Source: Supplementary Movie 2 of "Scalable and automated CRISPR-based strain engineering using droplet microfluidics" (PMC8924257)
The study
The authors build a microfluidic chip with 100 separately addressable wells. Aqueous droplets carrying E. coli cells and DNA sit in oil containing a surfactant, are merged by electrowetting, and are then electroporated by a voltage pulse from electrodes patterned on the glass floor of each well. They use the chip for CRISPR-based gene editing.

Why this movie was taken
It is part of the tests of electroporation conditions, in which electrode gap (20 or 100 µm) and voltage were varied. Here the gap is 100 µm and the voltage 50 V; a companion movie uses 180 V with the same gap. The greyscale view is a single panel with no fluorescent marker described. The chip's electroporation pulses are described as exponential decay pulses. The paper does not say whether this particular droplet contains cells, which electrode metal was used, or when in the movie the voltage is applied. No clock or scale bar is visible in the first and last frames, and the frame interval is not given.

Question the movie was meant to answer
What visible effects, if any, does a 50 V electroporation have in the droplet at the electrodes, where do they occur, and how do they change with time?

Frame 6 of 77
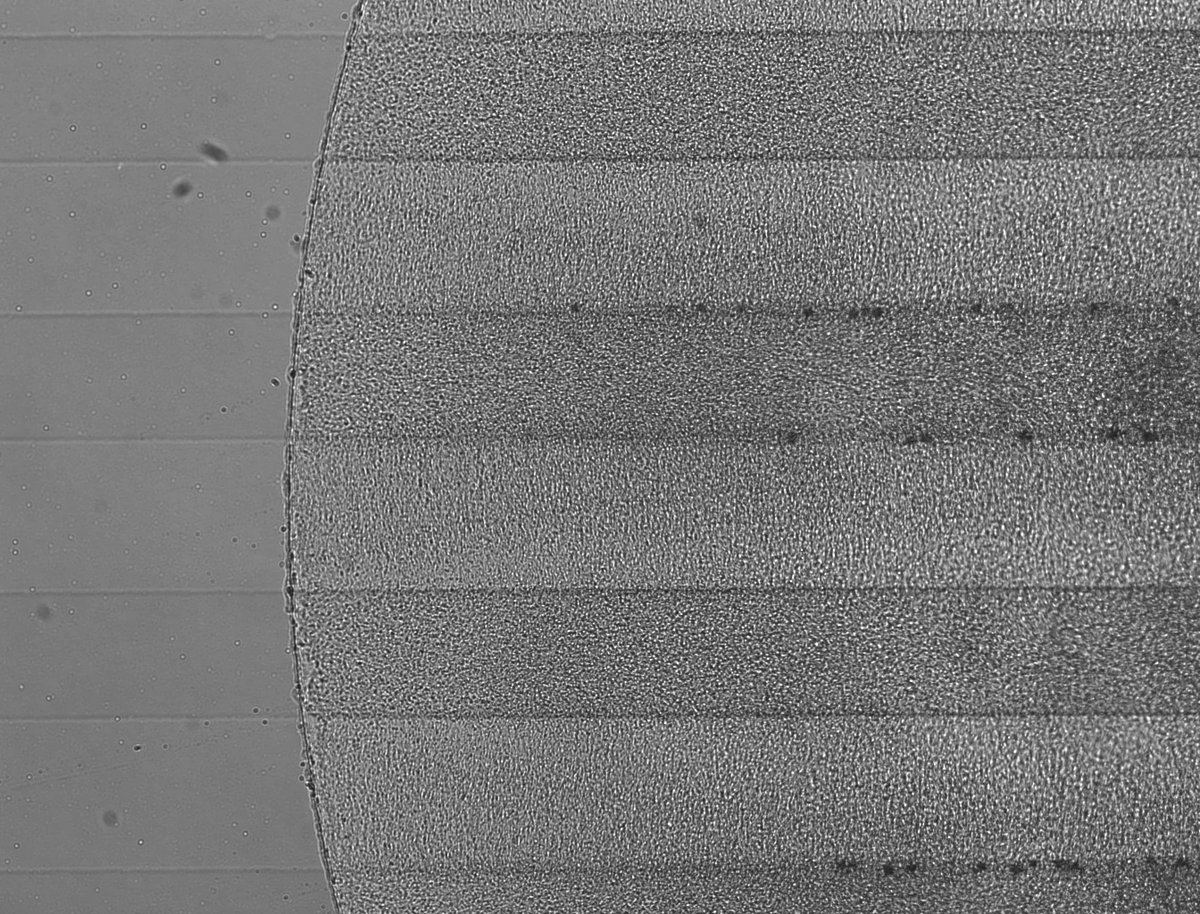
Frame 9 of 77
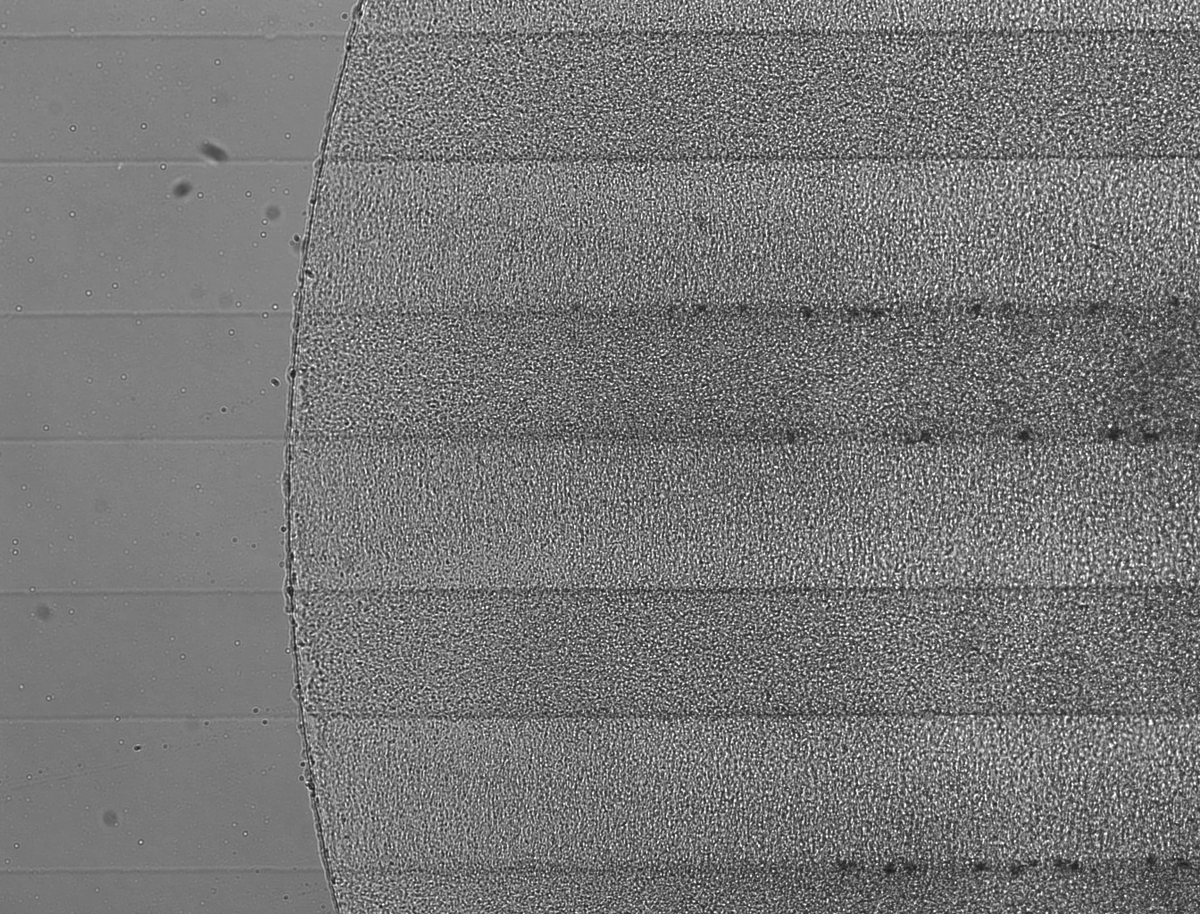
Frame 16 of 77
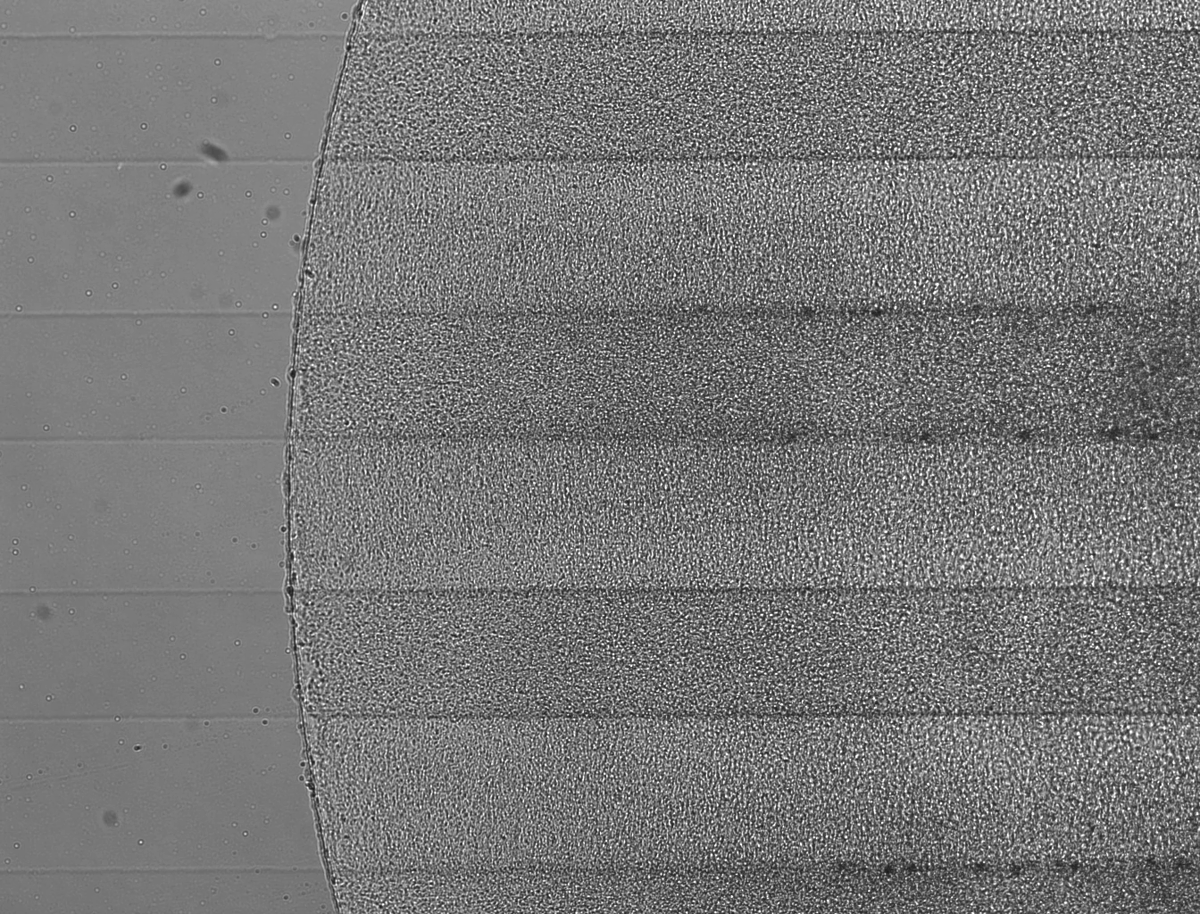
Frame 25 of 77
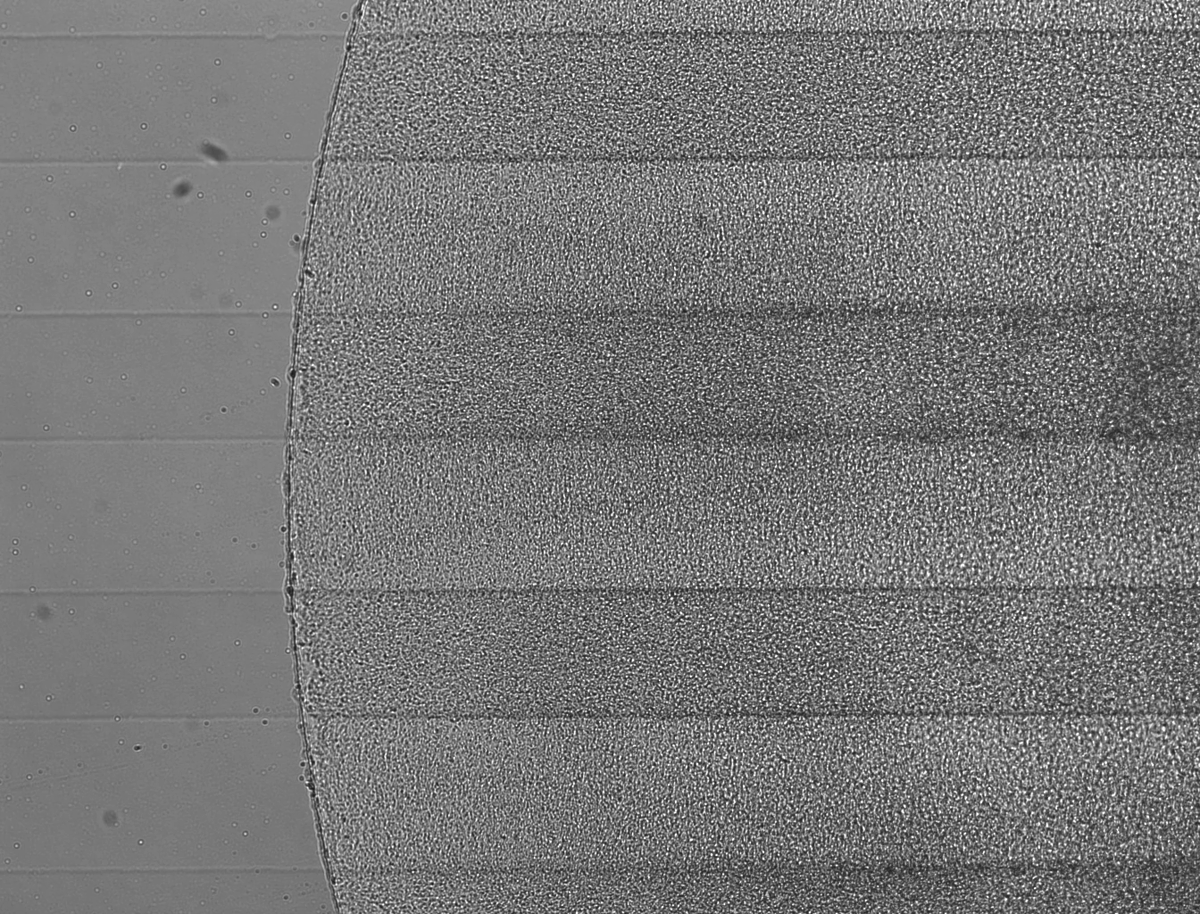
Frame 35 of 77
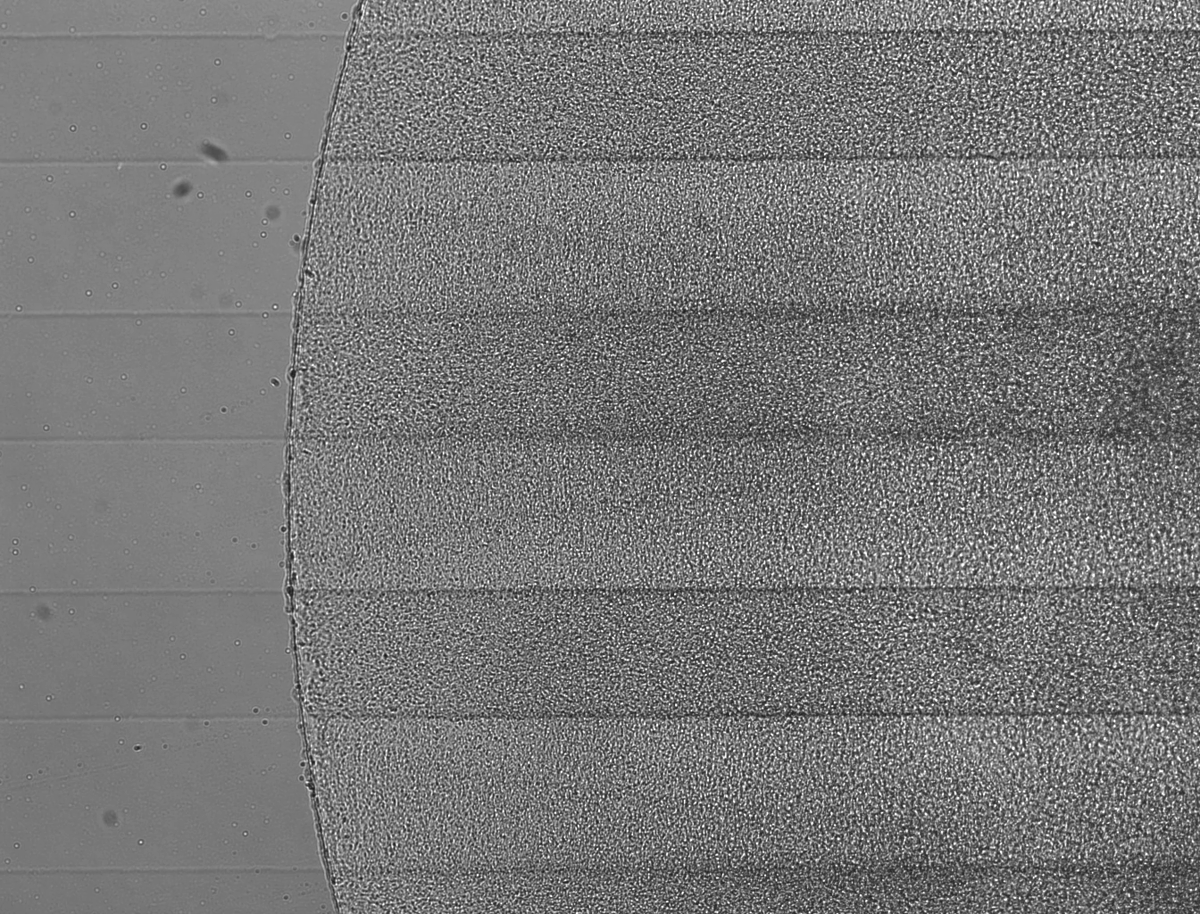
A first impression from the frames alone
One-directional displacement of the suspension leaves bright zones beside spot-free electrodes and darkened bubble-bearing strips. Seen: within one frame step each gap brightens beside a spot-free electrode and grades darker toward the spot-flanked one, and this barely relaxes by frame 77. The spot-free electrode edges also become crisper. Inference: cells have probably been swept toward electrodes of one polarity, clearing the other. Established: negatively charged cells move toward the anode, while hydrogen forms at the cathode, usually in larger volume than oxygen, so the two clues conflict unless flow carries the cells or the gas is at the anode. This matters because cells would then sample different fields and chemistry during one pulse.

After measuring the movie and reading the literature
Voltage pulse shifts bacteria toward the positive electrodes
In the two droplets filmed, one electroporation pulse shifted the bacterial suspension part-way across the 100 µm gap toward the positive electrode, where the bubbles also form; this was seen directly at 180 V and inferred from brightness at 50 V.

The tests that would settle the cause cannot be run here: no cell-free droplet, fluorescent cells, recorded polarity reversal or frames during the pulse. The one density check possible at 50 V, loss of fine texture beside the ground electrode, came out against single-cell clearing. What follows is limited to two droplets, one recorded pulse each.

Seen. Between frames 5 and 6 of the 50 V movie, 3 of 3 complete gaps brighten beside the electrode without spots. All 63 column blocks agree, early and at the end, while oil in the same rows stays within 0.3 grey levels. The bright zone is about 40 µm wide and narrows slightly. The electrode strip between spots darkens across its full width; the spot-free electrode itself hardly changes. So the first reader's bands are real, but the brightening is in the gap, not over the ground electrode.

The supplement gives the polarity: spots and darkening are on the positive electrode, as the text says for bubbles. Cells and gas are at the same electrode, and the supposed conflict disappears.

The 180 V movie (1 gap, 23 of 23 blocks) is direct. Cells retreat from ground behind a sharp front, leaving medium as clear as oil near the meniscus. Darker therefore means more cells there. Applying this at 50 V is inference. That the suspension moved toward the positive electrode is about 88% likely overall.

Why is less certain. Electrophoresis of negatively charged cells (about 75%) fits direction and rough distance, with an assumed pulse time. Several measurements fit poorly: distance does not scale with voltage, the centre of the positive strip darkens nearly as much as its edges, and brightness gains and losses differ by 20%. Flow, visible after the 180 V pulse, or an optical change at 50 V may contribute.

Two side points are unproven. The 180 V droplet begins with an opposite gradient, suggesting an unmentioned earlier reversed pulse. Ground edges gain a lasting dark line inside the droplet, compatible with cathodic reduction of indium tin oxide.

The paper prints the frames and discusses bubbles, not displacement; I looked at SI Figures 1 and 2, Figs 1 and 2, and text searches. The nearest paper, PMC4759816, already reports bacteria shifting during an electroporation pulse and treats it as uncertainty. What remains new is modest: the size, shape and persistence of the shift in this droplet geometry. Reversing polarity with fluorescent cells, beside a cell-free droplet, would decide it.

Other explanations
1. Flow during the pulse (electro-osmotic, electrothermal, bubble-driven) is the main mover: about 15%. For: Movie 3 has motion of 2-4 px per frame toward ground just after the pulse; out-of-focus cells remain in the cleared zone, so clearing depends on depth; a settled cell layer could be rearranged by flow. Against: in Movie 2 motion across the gap is at most about 0.1 px per frame by frames 6-7; every gap follows polarity. 
2. Optical change without movement (acid precipitation, swelling, lost scattering): about 10% as the main cause at 50 V, likely under 3% at 180 V. For: whole-width anode darkening, no texture loss at 50 V, 20% imbalance. Against: permeabilisation alone should be near-symmetric across the gap; empty medium is visible at 180 V. 
3. Focus, lamp or compression: under 1%. Oil steady; 63 of 63 blocks follow polarity. 
4. Ground-edge lines: cathodic reduction of indium tin oxide, about 50%; fine hydrogen bubbles, or unmasking and the water/oil index difference, the rest. Line 56 in Movie 3 droplet against 6 in oil; ITO darkens irreversibly at cathodic bias. Untested.

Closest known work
Nearest: PMC4759816 (opened by passages). An exponential pulse (1 ms, time constant 5 ms) shifts bacteria, including E. coli, during electroporation; electrophoresis, electro-osmosis and pressure are named, and the shift is used as an uncertainty. Same: bacterial displacement by an electroporation pulse. Left as new: a depletion band and anode crowding across a coplanar-electrode droplet gap, lasting seconds. 
PMC6189965 (opened by passages): electrophoretic concentration, then lysis, of bacteria; same force, minutes of voltage and a membrane. 
PMC4543935 (opened by passages): DC patterning of particles in microdroplets between close electrodes; not cells or electroporation in passages read. 
PMC9414362 (opened): pulse bubbles measured at the cathode, unlike here. 
PMC10895603 (opened): cathodic darkening of ITO. 
PMC9481174 (opened): nothing on this. Other hits seen as abstracts only.

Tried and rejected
Focus or lamp change: oil flat. Blended frame: frame 5 gives weights 0.92/0.02, not a clear blend. Tracking through frames 5-6: correlation 0.12-0.17, unusable. Texture loss as a density measure at 50 V: did not support clearing. Exact brightness conservation: 20% mismatch. Movie 1 as a control: unsuitable. Conflict between cells and gas: removed by the labels.

